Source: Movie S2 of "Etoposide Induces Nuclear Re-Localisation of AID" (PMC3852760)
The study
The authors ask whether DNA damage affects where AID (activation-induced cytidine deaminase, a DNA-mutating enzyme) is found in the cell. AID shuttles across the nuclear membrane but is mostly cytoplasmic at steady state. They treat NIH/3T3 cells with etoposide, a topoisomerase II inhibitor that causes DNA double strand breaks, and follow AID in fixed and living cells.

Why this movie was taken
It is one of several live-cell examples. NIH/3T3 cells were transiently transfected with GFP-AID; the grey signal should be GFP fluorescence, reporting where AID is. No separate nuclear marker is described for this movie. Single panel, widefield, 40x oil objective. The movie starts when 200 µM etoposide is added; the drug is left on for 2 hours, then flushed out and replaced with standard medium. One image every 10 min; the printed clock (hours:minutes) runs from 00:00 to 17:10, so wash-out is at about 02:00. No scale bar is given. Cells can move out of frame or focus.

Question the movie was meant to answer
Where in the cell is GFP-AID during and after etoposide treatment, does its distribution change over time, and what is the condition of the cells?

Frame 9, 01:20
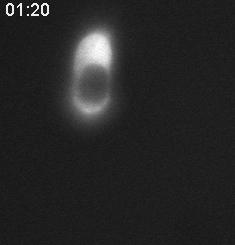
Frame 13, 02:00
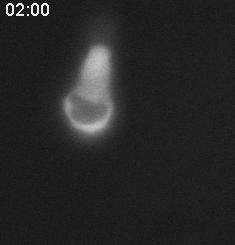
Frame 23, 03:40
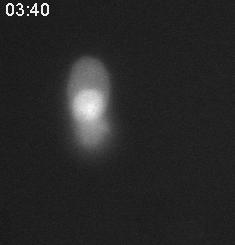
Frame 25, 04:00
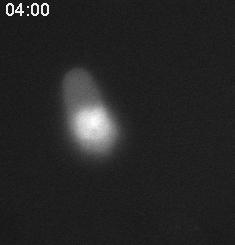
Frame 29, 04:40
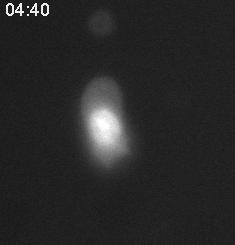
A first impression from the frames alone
GFP-AID distribution reverses in two stages: exclusion is lost first, then one compartment becomes enriched. Seen: the nucleus is dark with a bright rim at 02:00 and less contrasted at 02:20. The boundary is almost lost at 02:50, and a body brighter than the adjoining lobe stands out by 03:20 to 03:40. Established: AID shuttles by active import, CRM1-dependent export and cytoplasmic retention. Inference: a leak or loss of retention alone should stop at even distribution. Continuing on to concentration needs net import or nuclear binding, so two steps may be involved, such as release from the cytoplasmic anchor followed by import or trapping. The reversal is gradual over about 1.5 h and begins close to wash-out, so neither drug nor medium change is established as the trigger.

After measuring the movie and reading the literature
DNA-mutating enzyme moves smoothly into the nucleus
Around wash-out of a DNA-damaging drug, AID moves from outside the nucleus to inside it in one continuous sweep, as the paper reports; in the single cell carrying a nuclear marker, that marker also spills partly into the cytoplasm as the switch begins.

What this material cannot settle comes first: there is no untreated or wash-only movie, no inert reporter and no AID mutant, so cause and mechanism are untested. The specific test of a two-stage change, a pause at even distribution, came out negative in both cells where it could be tried.

The observation itself is sound. In the S2 fibroblast GFP-AID is excluded from the nucleus through drug exposure, nears equality at 02:50 and is over threefold enriched by 04:00; moving the measurement regions by a few pixels hardly changes this. Summed fluorescence stays within about 10% and nothing saturates in those frames, so protein is moving. All six measured switching cells, across S2-S5, cross from exclusion to enrichment, at different times even within one field.

The ratio climbs fastest through 1 and is slow earlier, around 0.6. A protein that is actively imported, exported and anchored can be carried straight through equality by one change in export or retention, so this movie does not require two events.

Two single cells keep the question open. In S5, the only marker cell, NLS-mCherry spreads into the cytoplasm: the signal nearly doubles between 01:50 and 02:20, fills the cell outline rather than forming a glare around the nucleus, and fades by 07:50 while cytoplasmic GFP falls. AID equalises in those 20 min and then enriches over 2.5 h. In S4, one cell touches equality and restores exclusion within 20-30 min. Loss of AID export alone would not release an import cargo. But the red rise had already begun during drug, its steep part coincides with medium change and refocus, nuclear red is saturated, and weaker import of a small marker would look the same. A barrier leak is therefore a lead from one cell.

The paper reports the reversal, its timing at crossover and its duration of about 110 min, shows it in Fig 2B, shows the transient cell in Fig S1B, limits the event to late G2 and suggests CRM1 or NES changes. Fixed DMSO and no-drug cells lacked nuclear AID. It does not mention the marker's spread. A later B-cell study saw no significant etoposide effect on AID location.

Verdict: a real, already published reversal; the two-step inference is not shown here. The remaining novelty is the marker's partial spread, n = 1.

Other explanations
1. Two processes: loss of compartment fidelity (barrier or general transport), then holding of AID by import or binding, about 30%. For: S5 marker (1 of 1); S4 lower cell reached N/C 1.10 at 04:40 and fell to 0.48 at 05:00 without enrichment (1 cell). Against: no shelf at 1 in 2 of 2 cells; mixing in S2 and S3 takes about an hour.
2. Transient envelope rupture, about 7% for S2; plausible for the S4 transient cell (within-frame mixing, recovery in 20-30 min). No rupture site is visible anywhere.
3. Dying cell with opened pores, about 5%. For: rounding and blebs, late permanent rounding of the S2 cell. Against: authors saw no apoptotic nuclei; 1 marker cell regained red exclusion; the S1 cell returned AID to the cytoplasm.
4. Focus, rounding or display artefact: below 3% for the reversal (signal conserved, jitter-robust, marker confirms the nucleus in S5). Still possible for the size of the 01:50-02:00 step.
5. Medium change as trigger: not excluded live. Onsets in S4 cells of one field range from about 02:20 to past 05:00, which argues against a synchronous wash effect; fixed DMSO and no-drug controls lack nuclear AID, though the legends do not say that these received the same flush.

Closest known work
Nearest, opened: PMC3852760 (source). Same reversal, crossover and duration. Left as new: the N/C curve shape (no pause at 1, 2 cells) and the marker's partial spread (1 cell).
PMC4914351 (opened at passages): MMS/H2O2 make AID nuclear in B-lymphoma lines through less nuclear degradation with PARP activation; etoposide had no significant effect on AID localisation there, which counts against generality. Here total signal does not rise.
PMC9156971 (opened at passages): AID trapped in the nucleus by truncated-AID condensates; trapping in principle, not after etoposide.
PMC9617480, PMC8657813 (abstracts only): interphase envelope rupture and repair, no AID.
PMC5418196 (abstract only): cyclin B1 sequestered in the G2 nucleus after damage; no permeability data.

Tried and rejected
Plateau at N/C 1: sought in S2 and S5, not found. In S5 exponential and logistic fits tie (AICc -110.4 both), so that curve does not discriminate. Otsu nuclear mask in S5 absorbed cytoplasm and halo and gave false N/C; replaced. Red N/C abandoned: nucleus saturated. S5 GFP N/C falls from 2.47 to 1.66 by 06:50, with nuclear green capped at about 214 and so not interpreted. S1 saturates from about 02:00 and was not quantified. In the S4 right cell one lobe saturates and the other is hazed by the nucleus (N/C1 0.91 versus mean 0.56 at 02:00), so its crossing time is uncertain (03:00 by the mean of lobes). S3 lower cell was unmeasurable from 03:40 to 04:10 and the upper from 02:40 to 03:40. Nuclear-glare explanation of S5 red tested and not sufficient. Searches for etoposide-linked nuclear leak found nothing matching; open-access titles and abstracts only.

